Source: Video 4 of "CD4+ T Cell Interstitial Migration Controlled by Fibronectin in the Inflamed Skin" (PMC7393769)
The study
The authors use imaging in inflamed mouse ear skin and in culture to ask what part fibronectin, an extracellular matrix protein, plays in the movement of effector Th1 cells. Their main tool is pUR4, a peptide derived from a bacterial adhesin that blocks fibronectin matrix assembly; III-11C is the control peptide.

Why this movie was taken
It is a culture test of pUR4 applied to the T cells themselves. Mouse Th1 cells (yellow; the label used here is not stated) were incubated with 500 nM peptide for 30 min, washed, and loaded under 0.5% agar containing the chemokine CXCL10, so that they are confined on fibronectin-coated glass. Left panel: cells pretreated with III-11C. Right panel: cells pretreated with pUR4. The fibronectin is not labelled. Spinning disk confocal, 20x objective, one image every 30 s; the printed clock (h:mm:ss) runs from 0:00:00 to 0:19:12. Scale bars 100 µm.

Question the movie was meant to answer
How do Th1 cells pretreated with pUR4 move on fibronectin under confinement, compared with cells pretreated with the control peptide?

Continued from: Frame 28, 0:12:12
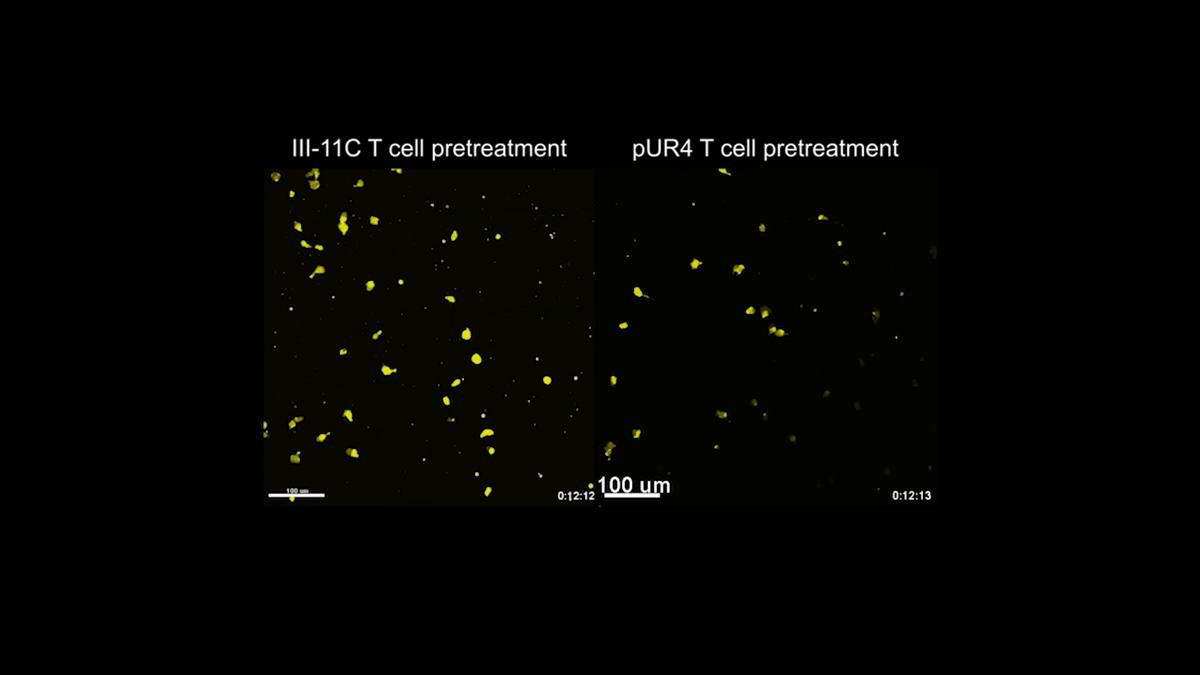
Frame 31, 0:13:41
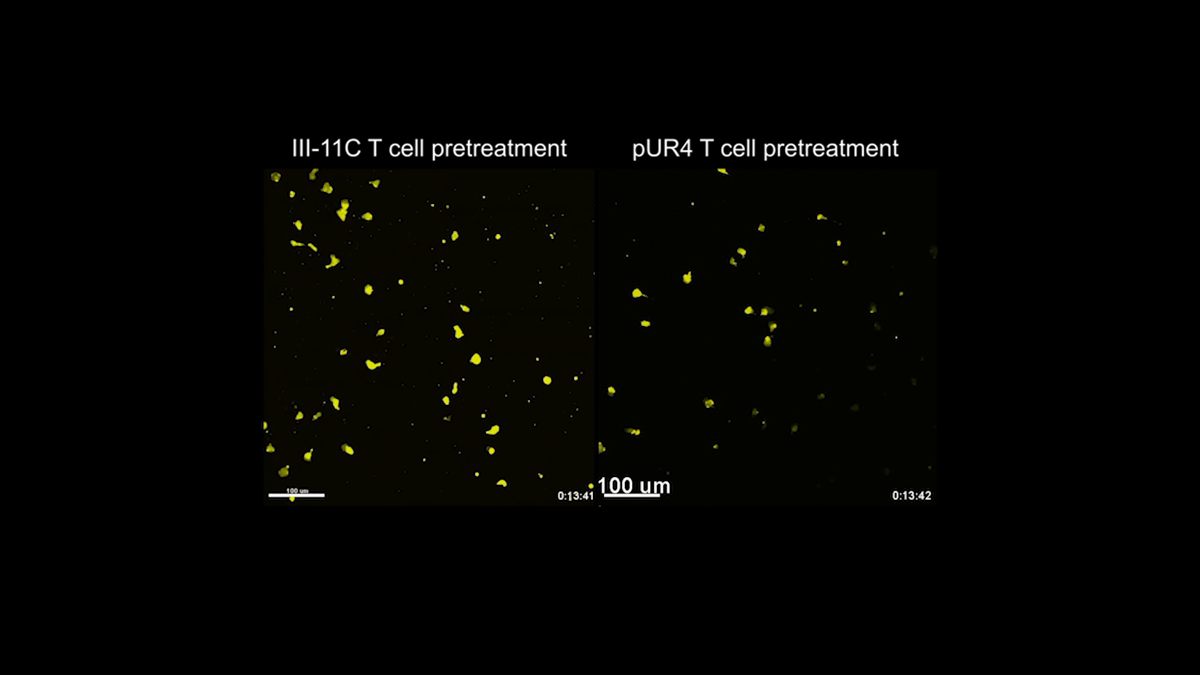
Th1 cells in both groups keep crawling, and the fastest pUR4-treated cells match the fastest controls: the quicker controls cover about 30–42 µm in 90 s and the three quickest treated cells about 29–41 µm. Other moving treated cells cover only 13–20 µm, but slow movers occur among controls too. The fastest treated cell keeps heading rightward and passes just below the long-process cell. This again argues against a strong direct effect of pUR4 on the motor machinery, though it rests on few cells.

Steering repeats familiar mechanics. A tailed control cell left of centre swings its body upward, then bends back leftward, its rear following. Another advances about 30 µm to the upper right before its front forks, probably into competing actin fronts. The large control cell near the centre soon turns leftward, so its dominant front was short-lived.

An overlapping pUR4-treated pair travels upward and begins to separate, while a touching control pair drifts up still in contact.

The long-process cell's body stays still with its process slightly shorter, about 12 µm. At the second anchored pUR4-treated cell, the fixed tip starts to creep toward the body, so its hold on the glass may also be weakening.

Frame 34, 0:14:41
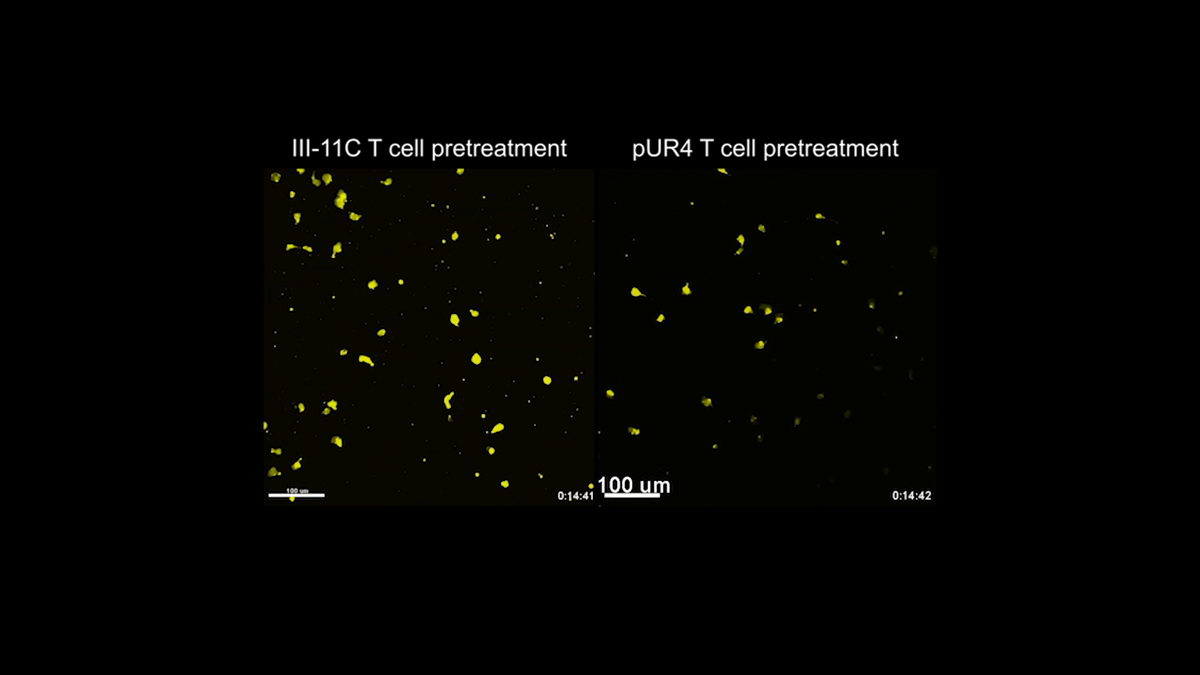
Th1 cells in both groups keep pace: clear control movers cover about 18–26 µm in this minute and clear pUR4-treated ones about 18–30 µm, again giving no sign that the peptide impairs the cells' own motility. The fastest treated cell is still the one heading rightward near its field's left edge, so pUR4 leaves at least this cell able to sustain a heading for several minutes.

The control cell that had forked its front now resolves it: one lobe takes over, the body moves upward and the narrow rear swings underneath. This supports competition between actin fronts, with the rear following the winner.

Contacts form and break as before. Two control cells below the centre press together into one curved outline, while two pUR4-treated cells below the central cluster, touching a minute before, draw apart in different directions. The pUR4-treated pair that was beginning to part instead travels upward about 20 µm, still close together.

The long-process pUR4-treated cell keeps its place. The second anchored pUR4-treated cell is now clearly reeling in its tether: the tip comes from about 39 to 34 µm from the body, which itself hardly moves. Its far attachment has probably released, with tether tension or contraction drawing it home.

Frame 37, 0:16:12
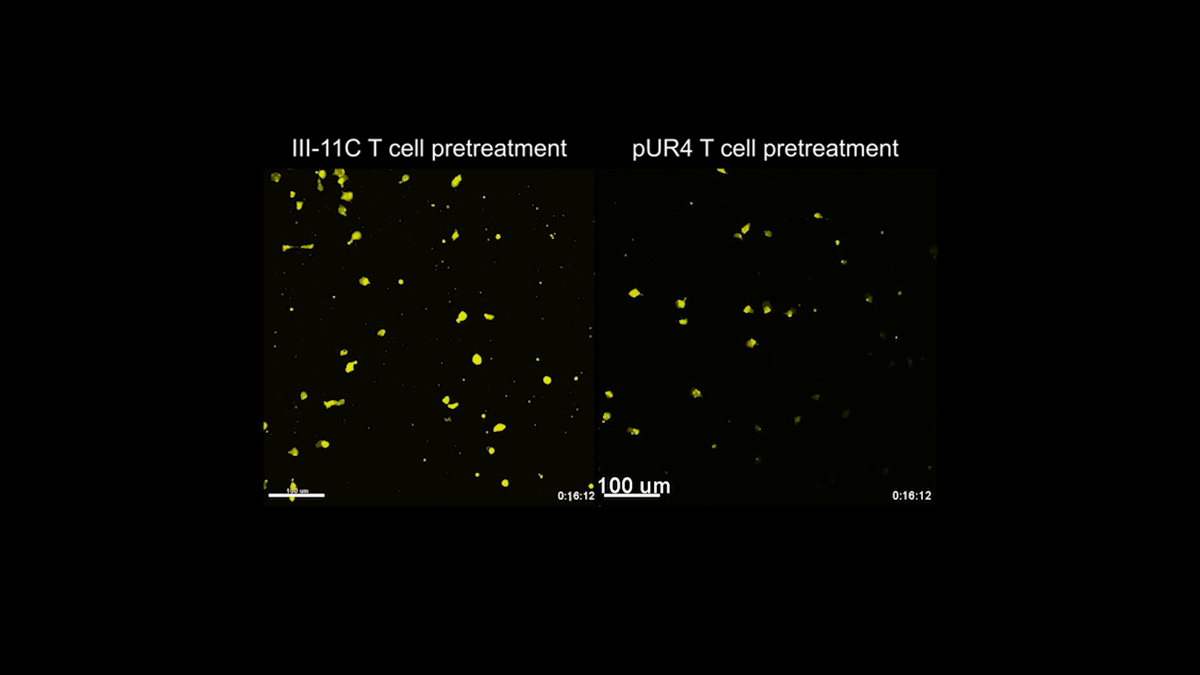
Th1 cells in both groups keep crawling: clear control movers cover about 25–40 µm in 90 s and pUR4-treated ones about 20–43 µm, so the peptide still shows no obvious effect on the motor. The persistent rightward pUR4-treated cell gains the most and ends just beneath another that has descended to meet it.

Two small control cells near the left edge pull in opposite directions until only a thin strand joins them. They look like the pair that sat side by side from the first frame, although passage through the upper-left cluster makes that identity uncertain. Long companionship would fit sister cells still joined by a midbody bridge; a membrane tether between adhering rears could look the same. The overlapping control cells at upper left also string out and part, and the pair with a curved outline below the centre resolves into two cells.

Rears still follow fronts: a control cell left of centre turns downward and its tail swings above it. Both anchored pUR4-treated cells are letting go. The long process shortens to about 6 µm, and the second cell's tip is drawn from 34 to 19 µm from its body, which has shifted only a few micrometres. Their anchoring is therefore slow release, not permanent failure.

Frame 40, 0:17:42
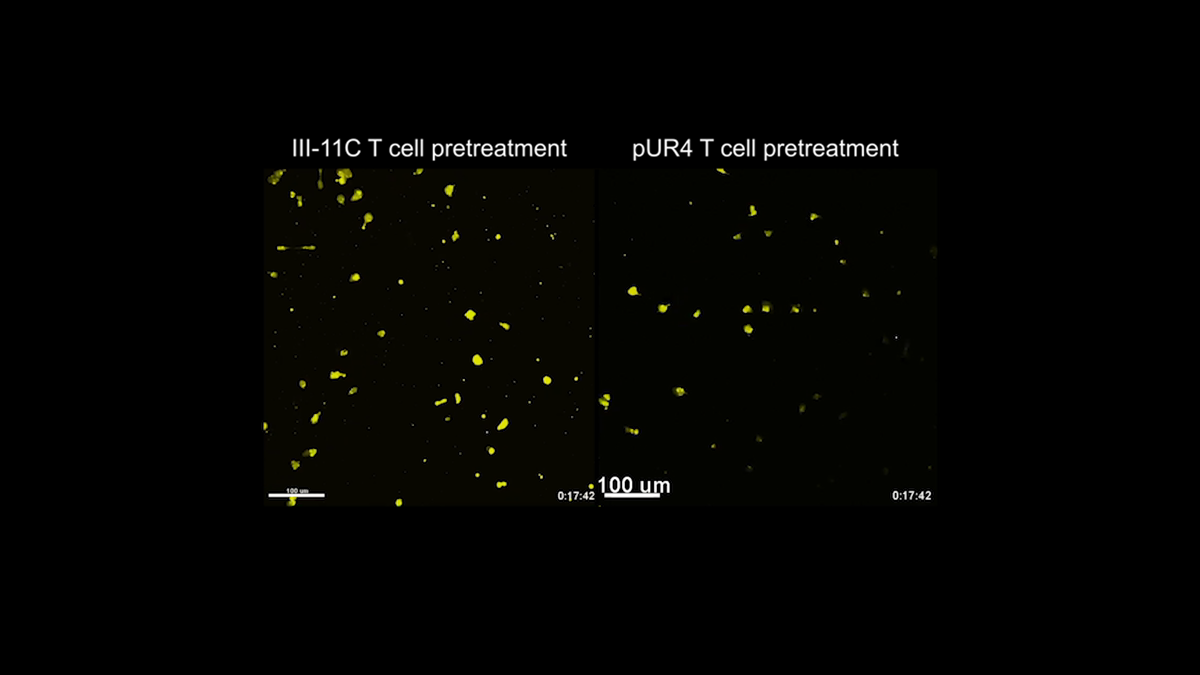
Th1 cells in both groups keep crawling at similar pace: clear control movers cover about 27–38 µm in 90 s, and clear pUR4-treated ones about 25–34 µm. pUR4 still shows no obvious effect on propulsion in these cells.

The control pair joined by a thin strand stretches from roughly 58 to 71 µm end to end, the strand growing fainter. Both cells are drawn out and advance more slowly than free movers, so the strand probably bears tension, though it could be a membrane tether or a midbody bridge. At the upper edge, another control cell stays in place with a long thin process, so such anchoring is not unique to pUR4.

The second anchored pUR4-treated cell has taken in its tether and now starts to crawl, shifting its body about 7 µm after some sixteen minutes almost still. Release of the tip before advance fits a rear that had been holding the cell back, although a resting cell becoming active could look alike. The long-process cell keeps a short process and has not moved off.

Contacts stay brief: the persistent rightward pUR4-treated cell passes its neighbour as that one moves left, and two touching control cells lower down part. Near the left edge, two pUR4-treated cells converge until they touch.

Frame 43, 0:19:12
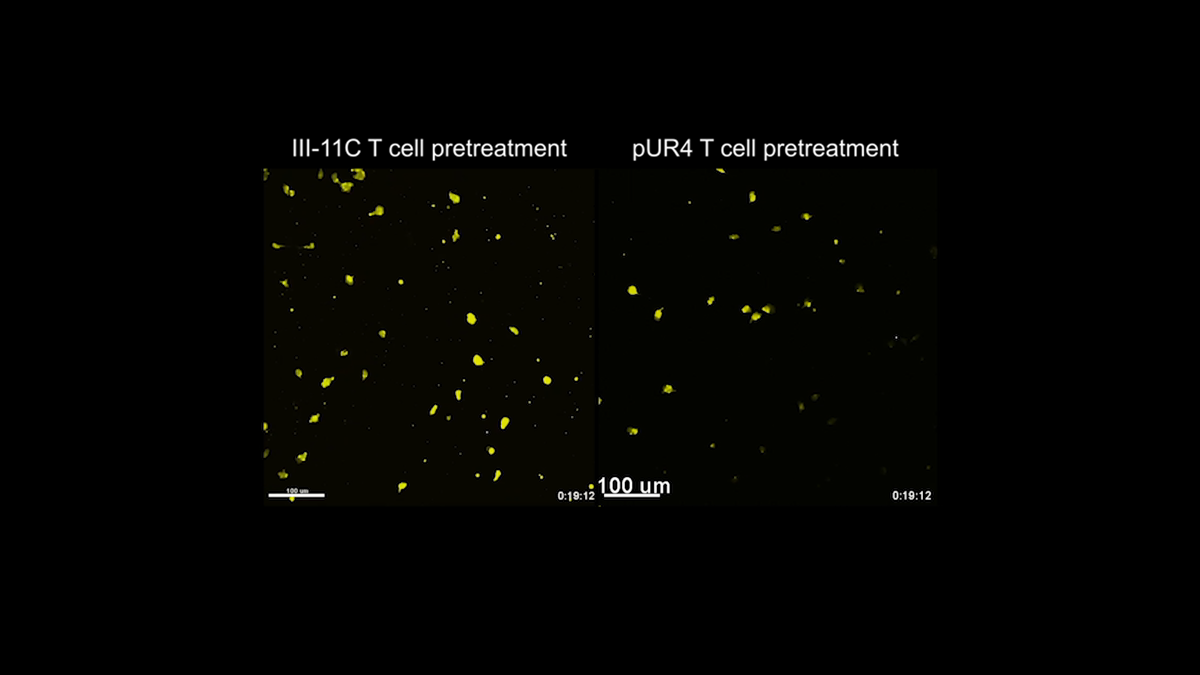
Th1 cells in both groups are still crawling at the end, with moving cells covering a median of about 18 µm in 90 s in controls and 20 µm after pUR4. The persistent rightward pUR4-treated cell bends diagonally upward over about 36 µm, while another joins the central cluster. A tailed control cell turns from upward to rightward, its knob swinging behind.

The control pair spreads from about 71 to 78 µm end to end while the middle of its strand fades into the background. The cells neither recoil nor speed up, so the strand may have thinned beyond detection or parted gently. The second anchored pUR4-treated cell, its tether withdrawn, crawls on by about 12 µm. At the upper edge, the anchored control cell draws its body about 17 µm along its process. Cells in both groups can thus free themselves. The long-process pUR4-treated cell remains in place with only a short spike.

Over 19 minutes, pUR4 pretreatment leaves polarity, steering, rear release and propulsion intact. Any effect in tissue would therefore more likely act through the matrix, although one field per group could hide small differences and the movie cannot show how much peptide remained bound after washing.

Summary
Th1 cells confined between agar and fibronectin-coated glass crawl in an amoeboid way, with a broad front and a narrow uropod. From other work, CXCL10 acting through CXCR3 drives Rac-dependent actin at the front, while RhoA and myosin II contract the rear. Both groups were polarised at 0:00:00 and crawling by 0:01:42, with no shared heading over the whole movie, which fits chemokinesis. Clear movers covered about 20–30 µm/min at best, turning as a new front took over and the uropod swung behind (control fork at 0:13:41, resolved at 0:14:41). Contacts were mostly brief, although a control cluster formed at upper left near 0:08:12 and later loosened. Some cells barely moved in either group. Two pUR4-treated cells stayed anchored by thin processes, then let go: one process held about 21 µm until about 0:10:12 and shortened to about 4 µm by 0:19:12; the other was reeled in between about 0:13:00 and 0:16:40, and its cell then crawled off. Both groups were still crawling at the end, so motility was sustained.

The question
PUR4-pretreated Th1 cells move much like controls: they polarise, steer, release their rears and sustain headings. With drift removed, automatically tracked moving cells averaged about 15 µm/min in both groups (35 control and 24 treated tracks; 95% range of the difference about −3 to +3), and tracks were about as straight. Controls were ahead only at 0:08:12 (median 29 against 22 µm in 90 s), as expected by chance among 14 intervals. In the paper's companion movie, where the fibronectin itself was pretreated, the same tracking, assuming a 30 s frame interval, gave about 2.5 µm/min for all cells on pUR4-treated fibronectin against about 8 on its control, so it can detect a real loss of motility. The movie therefore answers that pUR4 has no large direct effect on the T cells and points to the matrix as its target, consistent with its binding to fibronectin's N-terminal region (PMC6200241). One field per group cannot exclude a modest change. Replicates are needed, with a check that peptide remained bound after washing.

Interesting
1. Slow release of anchored processes. T-cell uropods are usually 3–5 µm long (PMC2276041), but these two pUR4-treated cells held processes or threads of about 20 and 30 µm. In both, the tip moved toward a nearly still body. The second cell then advanced about 18 µm from 0:16:12 to 0:19:12, as if release freed it. The shortening is clear, its cause uncertain; a control cell with a long process shows that it is not unique to pUR4. Test with myosin II or ROCK inhibition and adhesion imaging.

2. Tethered control pair. Two small cells, probably side by side since 0:00:00, pull apart to about 78 µm by 0:19:12 on a strand that fades from view after 0:17:42 without recoil. The long pairing favours sister cells with a midbody bridge, but a membrane tether is possible and their identity through the cluster is uncertain. Test with membrane dye, tubulin and midbody markers, and laser cutting to measure recoil.

3. A possible membrane scrap. A faint dot stays on the glass where the long process had its tip, visible once the process withdraws (0:12:12). It could be membrane left at an adhesion, which might carry signals, or debris the process had covered. My confidence is low, because debris is common: a control cell dragged one such particle about 10 µm as it crawled over it. Test with membrane-labelled cells at higher magnification, with and without integrin blockade.

